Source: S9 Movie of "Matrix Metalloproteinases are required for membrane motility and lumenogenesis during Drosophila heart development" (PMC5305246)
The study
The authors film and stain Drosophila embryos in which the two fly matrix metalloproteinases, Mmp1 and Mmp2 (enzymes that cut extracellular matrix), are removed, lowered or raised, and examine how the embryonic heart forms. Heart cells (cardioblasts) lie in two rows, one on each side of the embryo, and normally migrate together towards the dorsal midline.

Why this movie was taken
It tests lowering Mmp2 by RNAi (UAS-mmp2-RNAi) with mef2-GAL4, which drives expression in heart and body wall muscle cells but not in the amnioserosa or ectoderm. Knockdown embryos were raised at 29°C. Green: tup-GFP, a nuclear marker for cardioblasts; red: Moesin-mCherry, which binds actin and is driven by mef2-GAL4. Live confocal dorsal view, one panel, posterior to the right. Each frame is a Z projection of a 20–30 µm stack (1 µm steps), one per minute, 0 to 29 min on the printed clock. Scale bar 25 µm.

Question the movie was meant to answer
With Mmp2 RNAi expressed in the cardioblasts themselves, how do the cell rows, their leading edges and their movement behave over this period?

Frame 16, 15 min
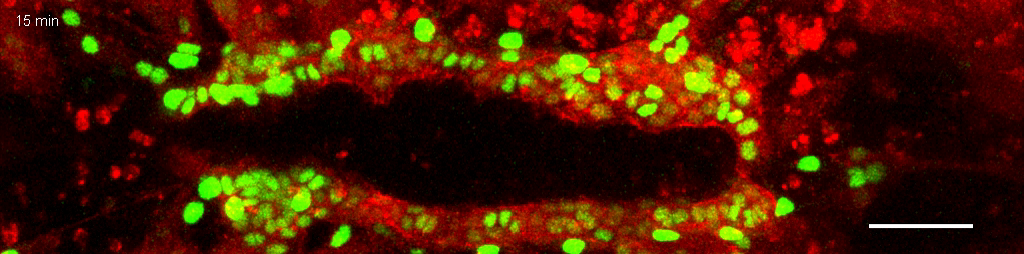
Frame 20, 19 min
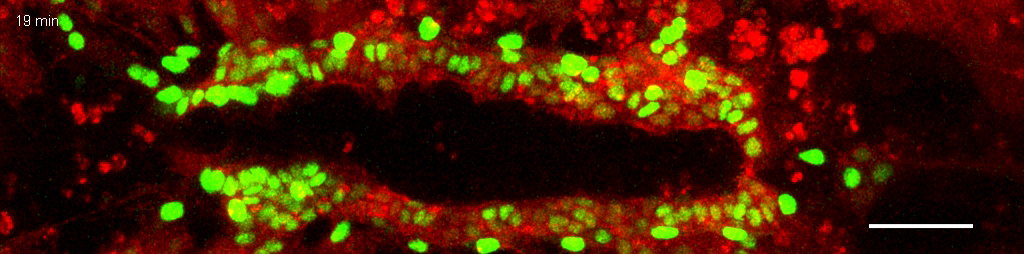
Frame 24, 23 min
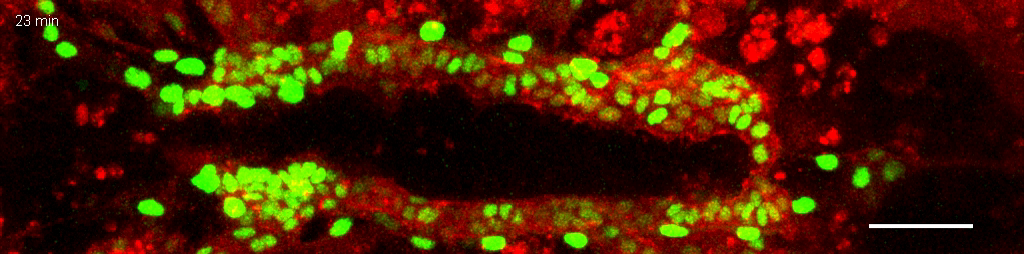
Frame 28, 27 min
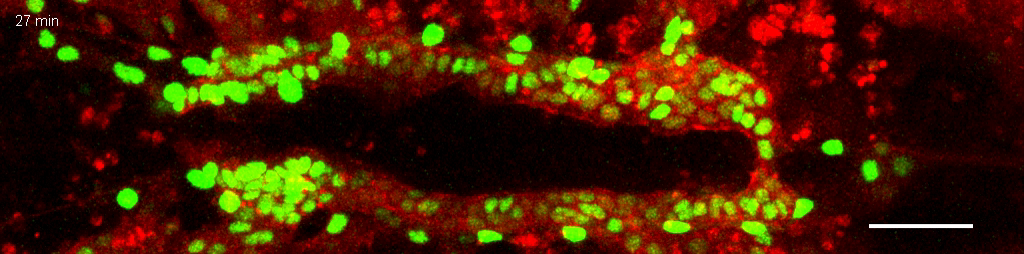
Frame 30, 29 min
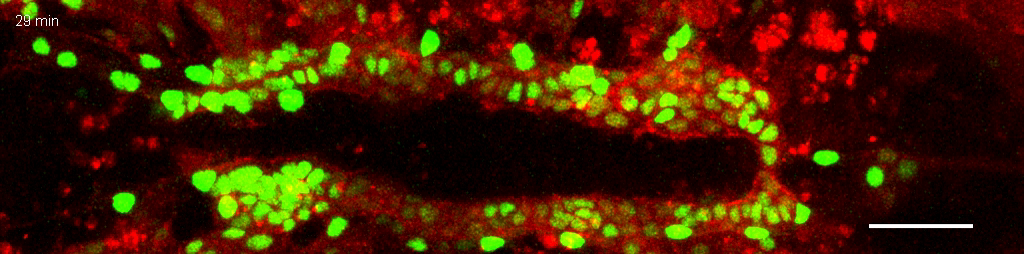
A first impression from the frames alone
A lone tup-GFP cell touches the anterior cluster, reverses, then migrates forward faster than any heart cell. Seen: the cell moves toward the cluster until about 12-15 min, lingers to about 17 min, then runs about 16-17 µm forward by 27 min (roughly 1.5 µm/min) and slows, while the adjacent cluster barely shifts. Heart rows converge at only about 0.4 µm/min, so Mmp2 RNAi in mef2-expressing cells coexists with fast single-cell movement nearby. Known: tup marks cardioblasts, pericardial and lymph gland cells and alary muscles, and some anterior pericardial-type cells leave the heart as wing heart progenitors. Inference: it may be such a cell released from the cluster's vicinity; whether it expresses mef2-GAL4 is unclear, as no obvious Moesin-mCherry body surrounds it.

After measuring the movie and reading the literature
Lone heart-side cell turns back, then migrates forward
In one fly embryo a single bright cell beside the front of the forming heart moved back towards the heart, paused there and then migrated forward about 16 micrometres; similar cells move forward in normal embryos too, so only the brief backtrack, seen once, is unusual.

What cannot be tested here comes first: the cell has no lineage marker, its path is a projection, it is unknown whether the RNAi acts in it, and no 29°C control movie exists. The reversal rests on one cell in one embryo.

Beside the anterior heart of this Mmp2-knockdown embryo, one bright tup-GFP nucleus acts as an independent traveller. It drifts forward, turns back 6.0 µm towards the clumped heart cells, stalls for about four minutes, and then runs 15.9 µm forward at 1.47 µm/min (continuous track). The cluster stays still along the body axis and the same registration recovers the cell's own run. Red texture around it moves the same way but five to seven times less, and it is faint, so partial carriage remains possible. Meanwhile the heart gap closes at 0.17-0.37 µm/min in total. The reader's numbers hold; 'touch' means nuclei abutting in projection.

Forward travel is not special to the knockdown. In five other movies, wild type included, 13 of 13 held tracks of lone bright cells move forward 4.8-17.3 µm. The heart rows there also drift forward by 1.3-5.3 µm, but removing the largest estimate leaves about 3-14 µm in all 13. A wild-type cell abuts the cluster and then advances 11 µm. Against this: seeds were picked by eye, two were lost, one mef2>Mmp2 cell did not advance, and a posterior lone cell in the knockdown movie moves backward. The claim is therefore limited to the anterior cells counted.

The reversal is unusual: 0 of 13 tracks match it, the largest being 1.9 µm in wild type. The cell's best 8 min, 1.66 µm/min, also exceeds the others' 1.2. But four tracks from mmp2 and double mutants lack the reversal, which speaks against Mmp2 loss as its cause.

The likeliest identity, inferred, is a pericardial-type cell, perhaps a wing heart progenitor. PMC5825839 tracks Eve-positive pericardial cells that detach and migrate anteriorly at this stage. Heart-anchoring and alary muscle cells also express tup (PMC5044875) and remain possible.

The source paper measures cardioblasts; the passages and figures opened, including S3 Fig and Fig 6 for this experiment, do not discuss these cells. Slow rows beside a fast single cell are expected if that cell is a different, normally migratory type.

Verdict: real; forward migration is known behaviour; the backtrack is an isolated, unexplained event. Marked pericardial cells tracked in 3D in several knockdown and 29°C control embryos would decide.

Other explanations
(1) Another tup-positive migrating cell, such as an outflow hanging structure cell or heart-anchoring cell, about 20% as identity: both are described near the heart tip; PS2/PS3 cells are described as moving posteriorly, which fits the backward run only. (2) Nucleus in an alary or other muscle, about 7%: tup marks alary muscle and a faint red sheet is nearby; no fibre is seen and the path reverses. (3) Passive carriage by tissue, or two nuclei exchanged in projection, about 3%: surrounding texture moves the same way but 5-7 times less; cluster is still; nucleus is continuous. Separate question of cause: knockdown-induced backtracking, about 7%: 1 of 1 knockdown movie, 1 of 4 lone cells followed there, and 0 of 13 tracks elsewhere, including 2 mmp2-mutant and 2 double-mutant tracks, which speaks against Mmp2 loss as the cause. 29°C imaging history or individual variation explains it equally well.

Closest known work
Nearest: PMC5825839 (opened; its movies not viewed). Same: dorsal live tracking at stages 14-16, single Eve pericardial cells, PS4/PS5 cells detaching and migrating anteriorly as wing heart precursors; tup-GFP also used there. Differs: wild type or Hox changes, no Mmp loss, and no reversal against the heart in the passages read. Left as new: one 6 µm backtrack and stall in one knockdown embryo. PMC5044875 (opened): tup in heart-anchoring cells, outflow muscle and alary muscles. PMC11230208 (opened): lymph gland niche cells move as a tight collective, unlike this cell. PMC5305246 (source, opened): cardioblast migration only. Tögel et al. 2008, wing heart origin, is known here only through PMC5825839 and was not opened. A search for Mmp2 with pericardial or wing heart migration gave only the source paper on heart formation.

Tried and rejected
Frame drift, repeated frames, nucleus swap: rejected. Passive carriage: unlikely, not fully excluded (faint texture moves the same way). Knockdown-only forward migration: rejected, forward in 13 of 13 held tracks elsewhere. Row drift as the whole reason for that forward movement: tested in a check and rejected, but it accounts for 1.3-5.3 µm. Failed tools: the all-nuclei tracker broke the lone track; a check lost it and crashed; a check lost it after 19 frames because of its step limit; its full track comes from checks. In a check one more main-movie seed was lost after 6 frames. Some a check tracks jump at the image edge or to neighbours, so counts use a check. Few row nuclei were linked in the main movie (3), so its drift rests on registration.

